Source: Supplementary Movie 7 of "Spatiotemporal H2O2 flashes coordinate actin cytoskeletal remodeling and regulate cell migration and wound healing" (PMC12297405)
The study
The authors work with human epithelial cell lines and ask what DUOX2, an NADPH oxidase enzyme that makes hydrogen peroxide, does in actin remodelling, cell migration and the repair of wounded cell layers.

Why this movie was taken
It is part of the scratch-wound assays. Confluent monolayers of BxPC3 cells (human pancreatic line) were scratched with a pipette tip to make a linear, cell-free wound, washed, and filmed in medium with 10% serum. Two genotypes are compared, named by labels at lower left: DUOX1/2 WT, which has its own DUOX enzymes, and DUOX1/2 KO, in which both genes were knocked out by CRISPR. The file opens on WT and ends on KO, apparently one after the other; whether they are ever side by side is unsure. Brightfield, no fluorescent marker. The methods give a 2X objective and one image every 30 min for 24 h. A clock is printed in some frames. Scale bar 100 µm.

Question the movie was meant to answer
How do the wound edges move over time after scratching, and does this differ between cells with and without DUOX1/2?

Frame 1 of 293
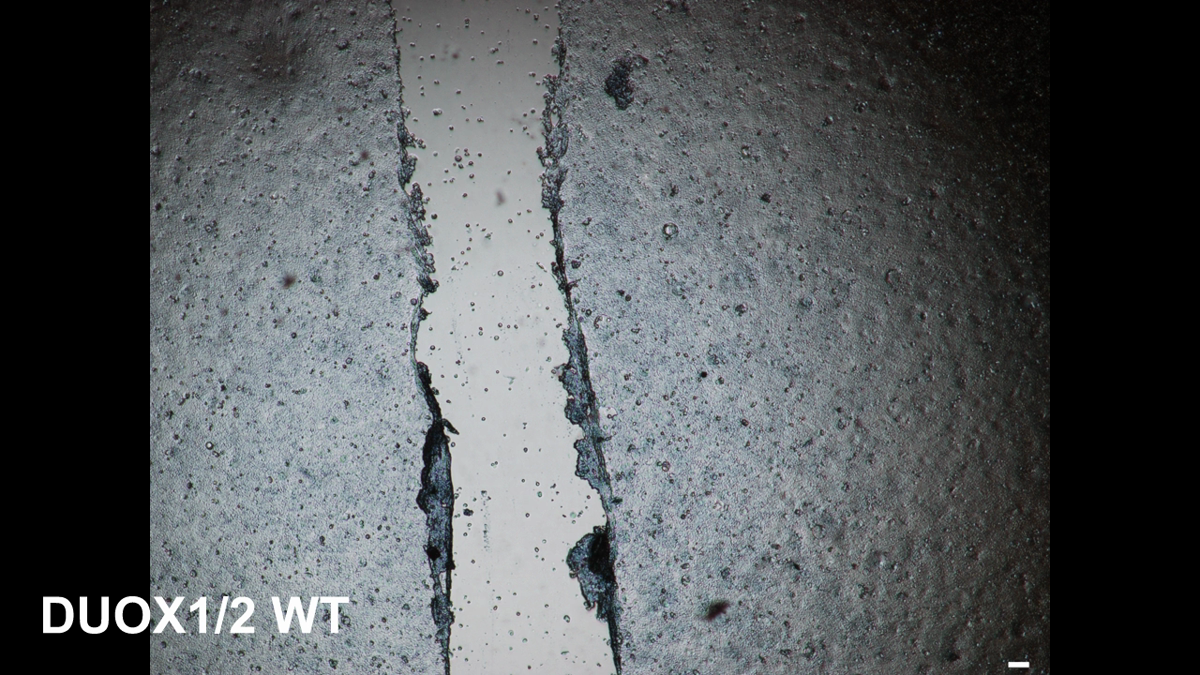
The BxPC3 cells form a confluent epithelial sheet, held to the plastic by integrin adhesions and to each other by cadherin junctions. In epithelia generally, a scratch gives edge cells a free border. They polarise toward it, push out actin-driven lamellipodia and pull the rows behind them along through their junctions, so the sheet advances as a unit. DUOX enzymes sit in the plasma membrane and vesicles and, when calcium rises, make hydrogen peroxide on the outer or vesicle-interior side. In other wounds this peroxide acts as an early damage signal, and it can oxidise cysteines on phosphatases and cytoskeletal proteins. The experiment asks whether the sheet needs that source to move; this wild-type layer, with its own DUOX1/2, is the reference.

The layer looks freshly wounded, and repair is not yet visible. The sheet is continuous on both flanks, with roughly 0.6–0.75 mm of bare plastic between them, many cell diameters across. Dense, ragged flaps line both margins, probably sheet that the tip peeled up and folded while its junctions held, so parts of the true front are hidden and the gap between the sheets' attached borders may be wider. Small round bodies in the gap are probably detached cells or debris. No broad, thin advancing front is evident, though single lamellipodia would be hard to resolve at 2X.

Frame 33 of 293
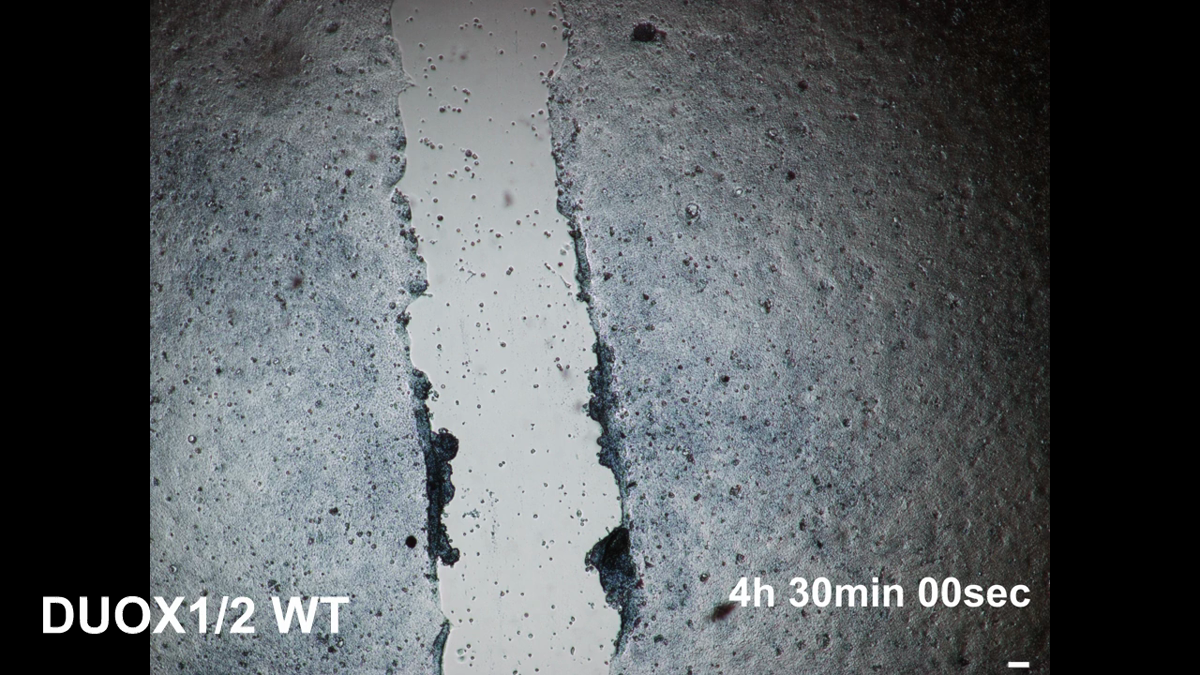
The wild-type sheet has begun to contract instead of closing the wound. For about the first 2 h its margins hardly move, apart from a peeled flap that swings from lying over the sheet to lying over the gap. From about 2 h 30 min cells on both flanks slide away from the wound, while debris on the plastic stays put. By 4 h 30 min the gap's middle stretch has widened from about 0.75 to 0.87 mm, and rows up to roughly 1 mm behind the margins have shifted by about 0.1 mm.

Elastic recoil usually starts at once and takes seconds to minutes. A delayed retreat over hours suggests an active change instead, probably actomyosin tension, passed from cell to cell through junctions, coming to outpull adhesion. Deep rows start within about an hour of the edge rows, so the whole flank is involved. In keratinocyte sheets, PIEZO1 channels at the wound edge cause local retraction (PMC8577841); whether they act here is not shown.

The margin fits tension: smooth concave bays lie between pointed corners, as in a tense border pinned at a few attachments. The flaps have compacted, probably because they contract without a substrate to resist them. Any lamellipodia are not yet producing net advance. Without the knockout, none of this can be tied to DUOX.

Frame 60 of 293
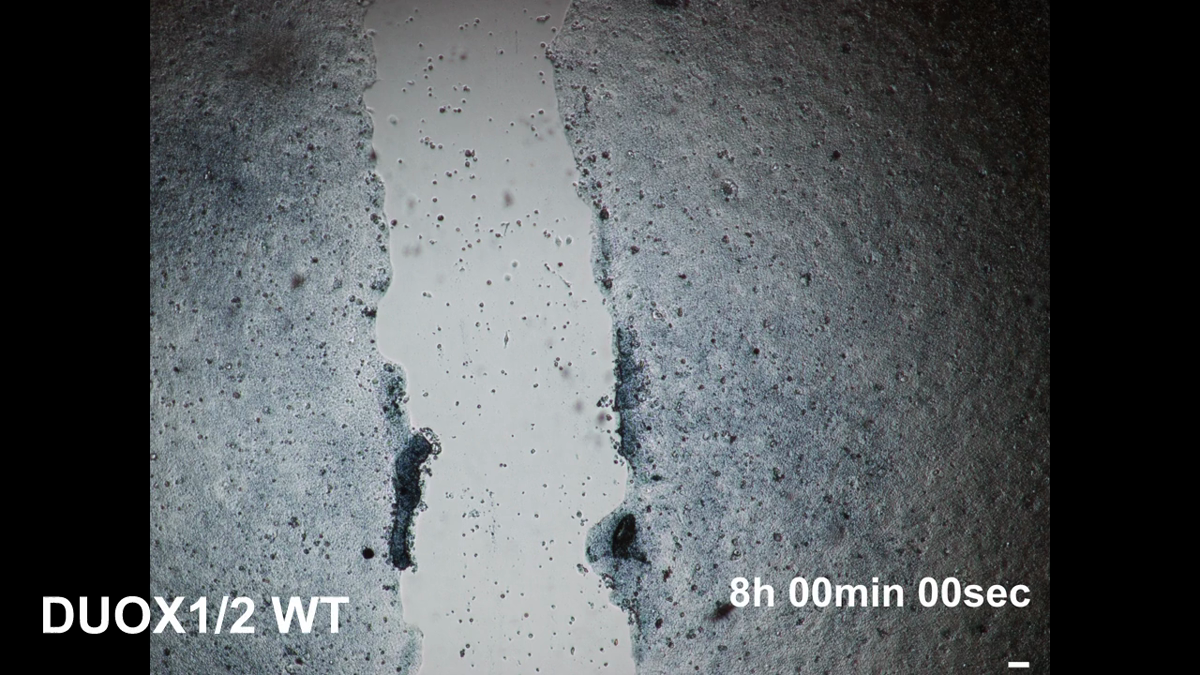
The wild-type sheet is losing ground faster, now as a broad, coordinated retreat. By 8 h the middle of the wound has widened from about 0.9 to 1.1 mm, each margin withdrawing at about 30 µm/h on average through most of this interval. Bodies riding on both flanks move roughly 0.2 mm away from the wound at a fairly steady rate, while debris on the plastic stays put. On one flank, rows about 1 mm back move nearly as far as those near the edge; on the other, rows more than 1 mm back move at least as far. The pull is therefore probably exerted and transmitted deep in the layer, rather than confined to a contractile cable at the margin.

The edge is also starting to spread. One compact flap on the margin has put out a thin, smooth, convex lobe onto the plastic; its front holds position while the neighbouring border withdraws. Several other flaps have thinned, so their contraction was not the end point: some cells are probably re-adhering and flattening. A spindle-shaped single cell in the gap suggests the plastic permits attachment. Lamellipodial activity is likely in the lobe but unresolved here, and spreading does not yet offset the retreat.

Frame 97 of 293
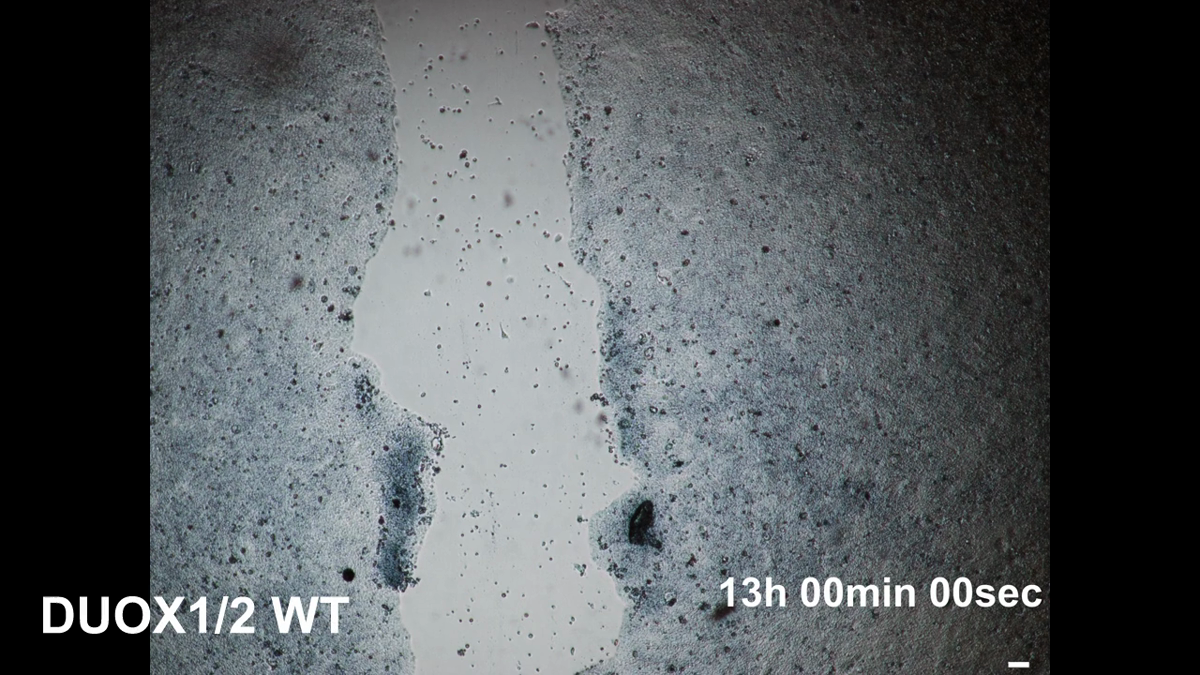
The wild-type sheet is turning from retreat to repair, but unevenly. The gap is widest on average near 10 h, about 1 mm. Toward one end of the wound both margins then move onto bare plastic, narrowing the gap there from roughly 0.95 to 0.8 mm by 13 h behind a smoother front, and bodies near the edge on one flank ride forward by about 0.1 mm. Farther along, one margin withdrew another 0.1 mm while the opposite one began to creep forward, so the gap stays near 1.1–1.2 mm.

The reversal starts at the margins. Rows about 1 mm behind them are still sliding away from the wound at 13 h, though more slowly, so traction at the edge has probably begun to overcome the contractile pull locally before its effect reaches the depth of the layer.

The peeled flaps appear to be one source of advance. The largest has thinned and broadened, pushing its border into the gap, and a dense strip on the opposite margin has flattened into the sheet, consistent with cells re-adhering and spreading. Single cells on the plastic have also elongated. Crawling, flattening and division could all contribute to the advance; this view cannot separate them.

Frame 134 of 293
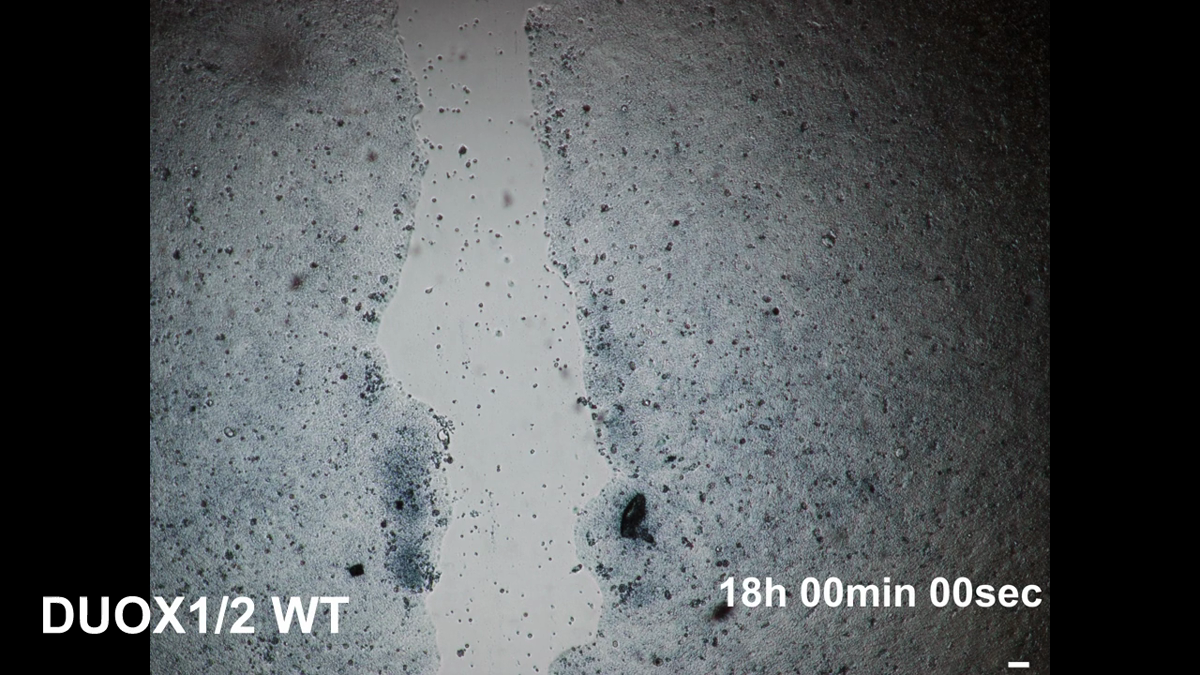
The wild-type sheet is now in sustained, collective repair, with both margins advancing along nearly the whole visible wound. Between 13 and 18 h the gap narrows from about 0.8 to 0.55 mm at its narrow end and from 1.2 to 0.95 mm at its widest. Each edge gains about 20 µm/h on average, but the pace declines, from nearly 25 µm/h at first to about 16 µm/h by the end. The stretch that was still retreating now advances too.

Bodies carried near the edge on both flanks also move toward the wound, by about 0.03–0.1 mm, while most debris on the plastic stays put. Rows about a millimetre back have stopped withdrawing but hardly move forward. The near-edge layer is therefore being drawn on, probably because lamellipodial traction now exceeds inward contraction, with the pull fading with depth. The bays and lobes keep their outlines as they advance, which favours crawling on a broad front over a contracting cable, without obvious leader fingers. The large flap keeps thinning and its dense core is breaking up, so redistribution of its cells probably contributes locally. One elongated single cell is reached by the advancing edge. DUOX dependence remains untested until the knockout.

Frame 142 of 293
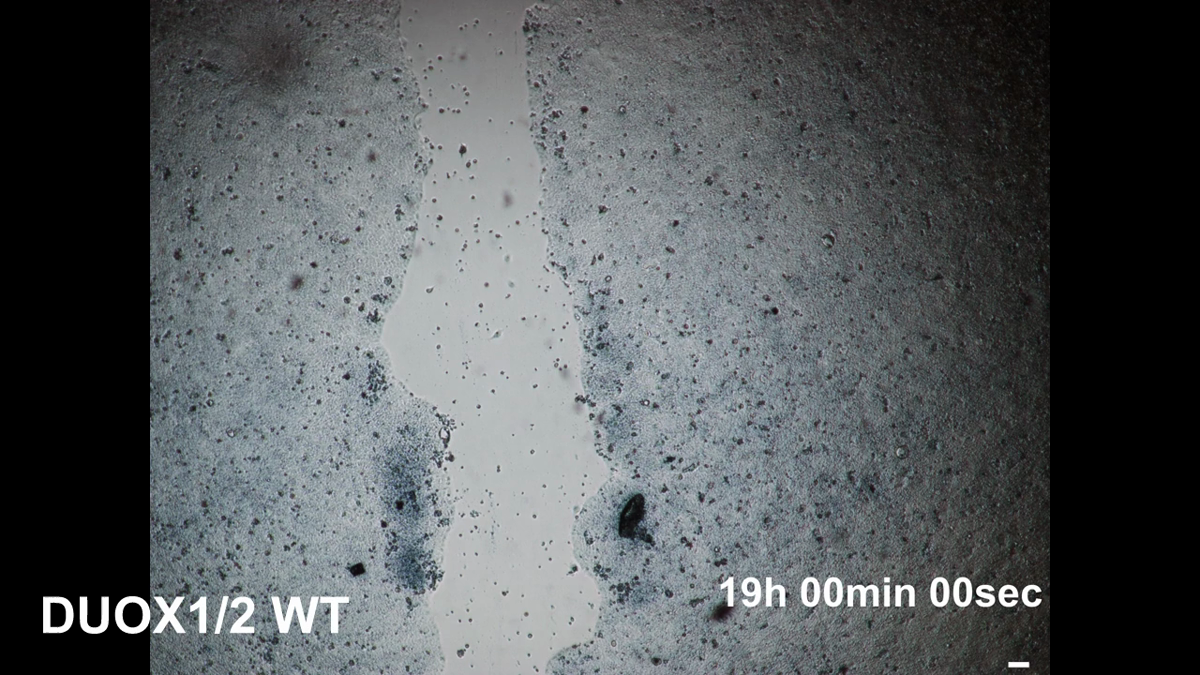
The wild-type sheet keeps crawling into the wound, but more slowly than before. In this hour each margin gains about 13 µm on average, less than a cell diameter or so, roughly half its pace at 13–15 h. The advance is visible in the deep concave bay, at the tip of the convex lobe opposite and at both ends of the visible wound. The narrow end closes by some 25 µm, to about 0.55 mm, while debris on the plastic holds still. The cause of the slowing is not visible; the edges are still too far apart for contact to explain it.

Bays and lobes keep their shapes, so the bay is not filling faster than its neighbours. That again favours traction spread along the front over a purse-string, which would be expected to flatten concave stretches first, though one hour is a short test. Some clumps at the margins shift forward by a similar small amount, while bodies deeper in the flanks show no clear displacement. Any pull on rows farther back is therefore too small to detect over this interval.

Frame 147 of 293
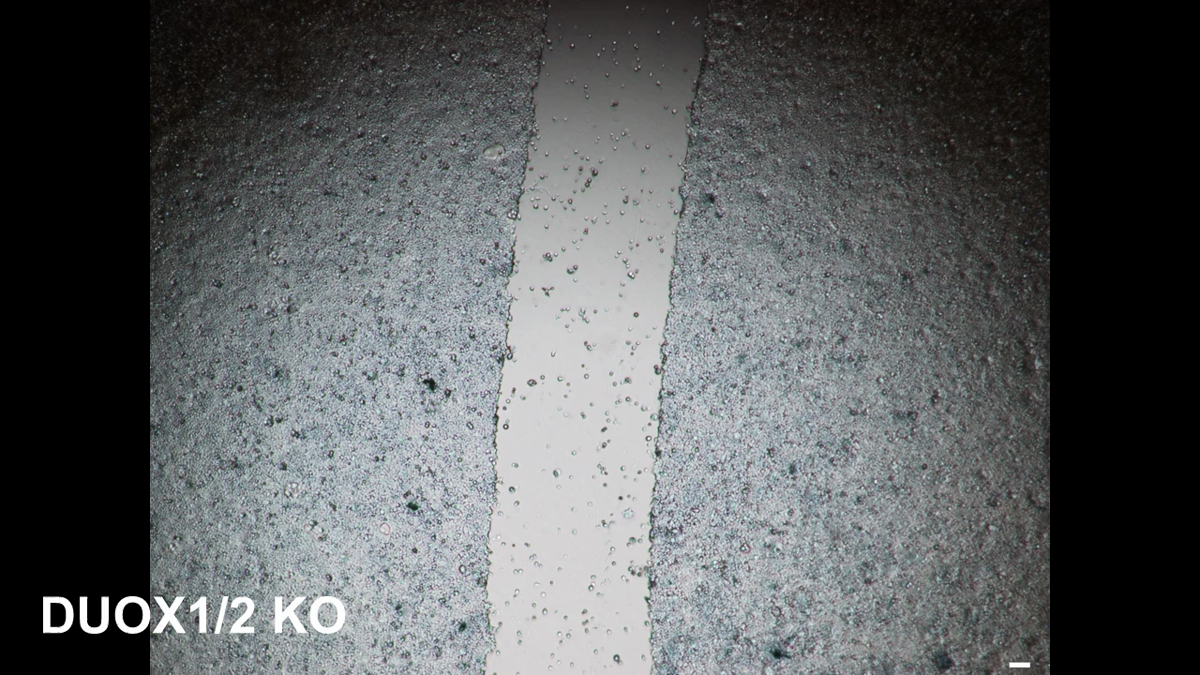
The system is now a different layer, cells lacking DUOX1 and DUOX2, probably just after scratching, although no clock is shown. The wild-type sequence ended at 19 h with its wound still open, about 0.55 mm at the narrow end and 0.95 mm at the deep bay. Its early retreat had cancelled its later crawling, so on average its gap was no narrower than at the start.

The knockout cells have formed a continuous sheet on both flanks, so DUOX is not required for these cells to reach confluence. Their gap is about 0.75 mm wide, similar to or slightly wider than the wild-type start, but its margins are straight, nearly parallel and jagged only at the scale of cells. Small rounded cells line the edge, with no broad thin front. The large folded flaps of the wild-type wound are missing. The knockout sheet may peel less because cohesion or adhesion differs, or this scratch may simply have been cleaner. That difference could itself alter retreat and closure. One frame shows no movement, so the genotype effect remains untested.

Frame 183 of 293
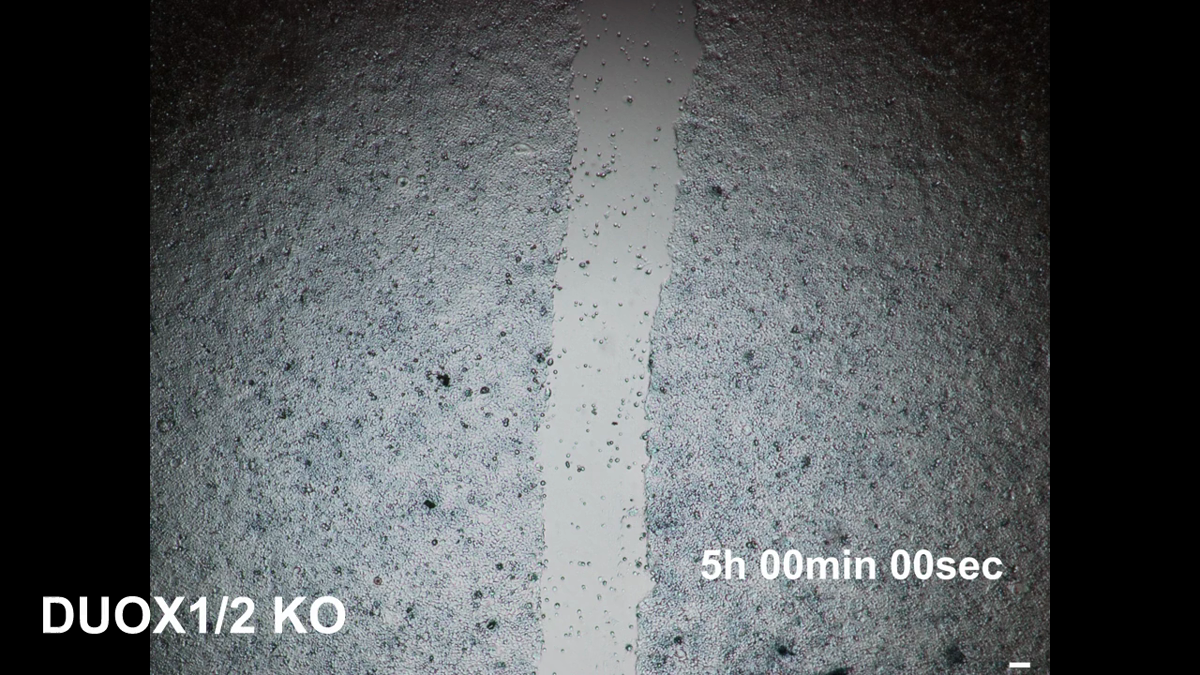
The knockout sheet is closing its wound without the hours-long retreat of wild type, slowly at first and then faster. By 5 h the gap has narrowed from about 0.75 to 0.5 mm along most of its length, but only about 0.1 mm of that came in the first 2 h 30 min; by 4–5 h each margin gains 35–40 µm/h. Wild type at a similar time had widened. DUOX is therefore not required to start forward movement.

Within the first hour the sharp refractile margin becomes pale and thin, as expected if edge cells flatten and extend lamellipodia, though these are unresolved. Allowing for an early shift shared by both flanks, one margin gains about 0.15 mm and the other about 0.1 mm. A clump at the edge rides forward with it, but bodies a few hundred micrometres behind follow only from about 3 h and move some 30 µm. The leading rows are probably stretching first and then starting to pull those behind.

Losing DUOX might lower contractility or strengthen adhesion. This scratch's unpeeled margins could help too, but another wild-type wound filmed in this study had a clean edge and still withdrew, by about three cell diameters over some 3 h 30 min, before advancing. Peeling is therefore unlikely to be the whole explanation.

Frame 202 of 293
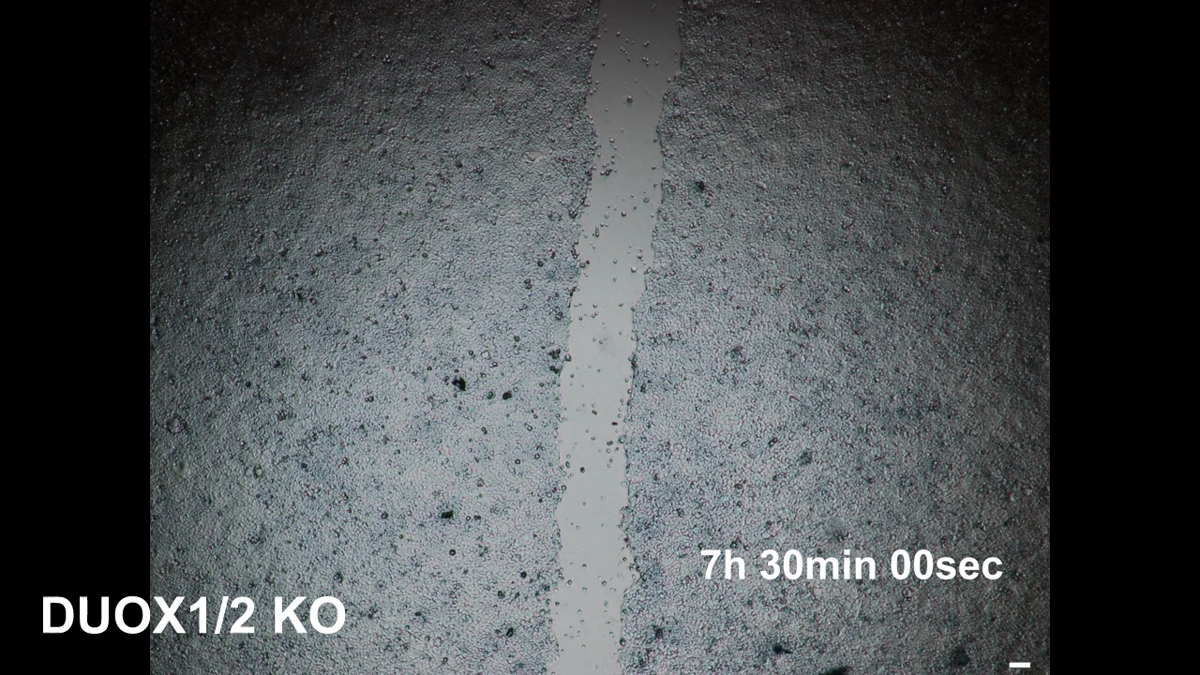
The knockout sheet holds the faster pace it reached by 4–5 h, and the pull now reaches well behind the front. Between 5 h and 7 h 30 min the gap shrinks from about 0.5 to 0.32 mm along most of its length. Both margins now gain almost equally, roughly 0.09 mm each, or about 35 µm/h. Wild type managed about 25 µm/h at its best, and was still retreating at this age.

Bodies riding about 0.5 mm behind one edge move some 75–95 µm toward the wound while debris on the plastic stays put. On the opposite flank, one near the margin moves about 90 µm and one about 0.8 mm back hardly shifts. The inward pull has thus grown and spread since the first hours: front traction is probably transmitted through junctions that work without DUOX, fading with distance. Beyond that reach, about 1 mm or more from the wound, some rows slip backward by only about 10–30 µm, a faint counterpart of the wild-type retreat.

The margins stay roughly parallel without leader fingers, favouring broad crawling. Cleaner margins may explain part of the earlier start, but less readily this higher speed. Lower contractile resistance is a guess, and one wound per genotype cannot settle it.

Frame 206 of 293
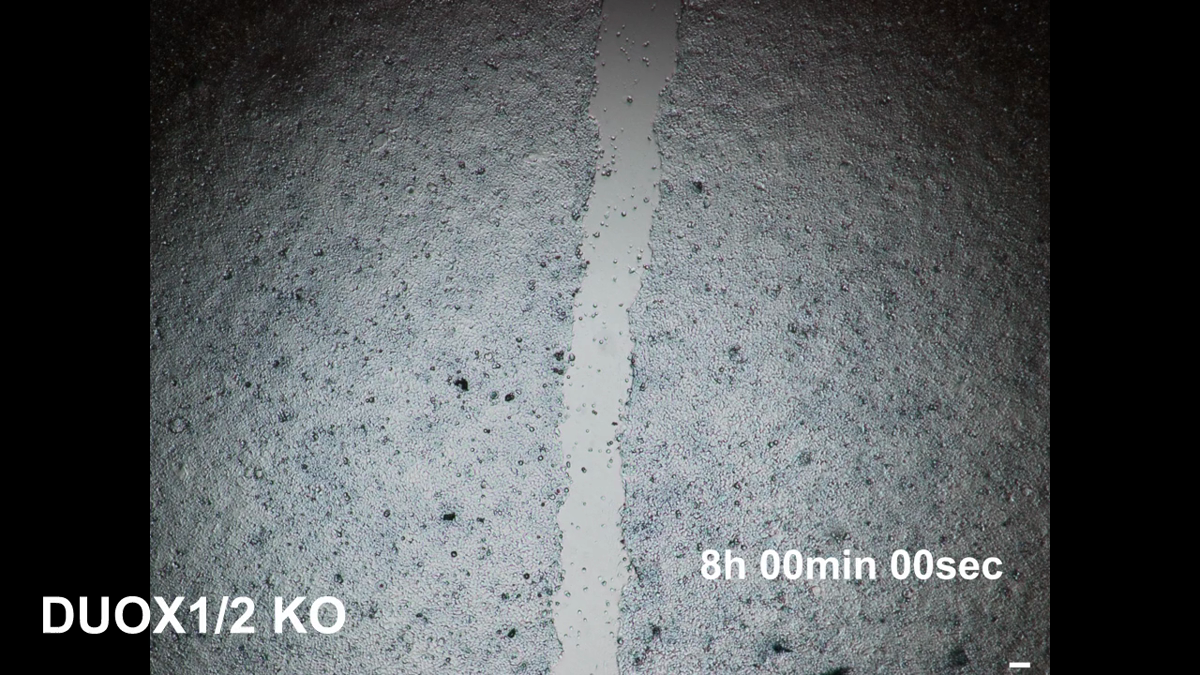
The knockout sheet keeps crawling into the wound at about its earlier pace, with no new phase of repair. In this half hour the gap narrows from about 0.31 to 0.27 mm along its middle stretch. Each margin gains roughly 15–20 µm, about one cell diameter, while debris on the plastic stays put.

Forward movement still fades with distance from the front. Clumps at the margin ride forward almost as far as the edge itself, bodies about 0.5 mm back shift only about 10 µm, and the far flank shows no clear displacement; its brightening looks like lighting rather than a cell response. This gradient fits front traction passed back through junctions, with the rows between probably stretching, although these shifts are near the limit of measurement.

The margins keep their shallow irregularities without obvious leader fingers, so traction is probably still shared along the front. The opposing edges have not met, so contact between them cannot yet have slowed the advance.

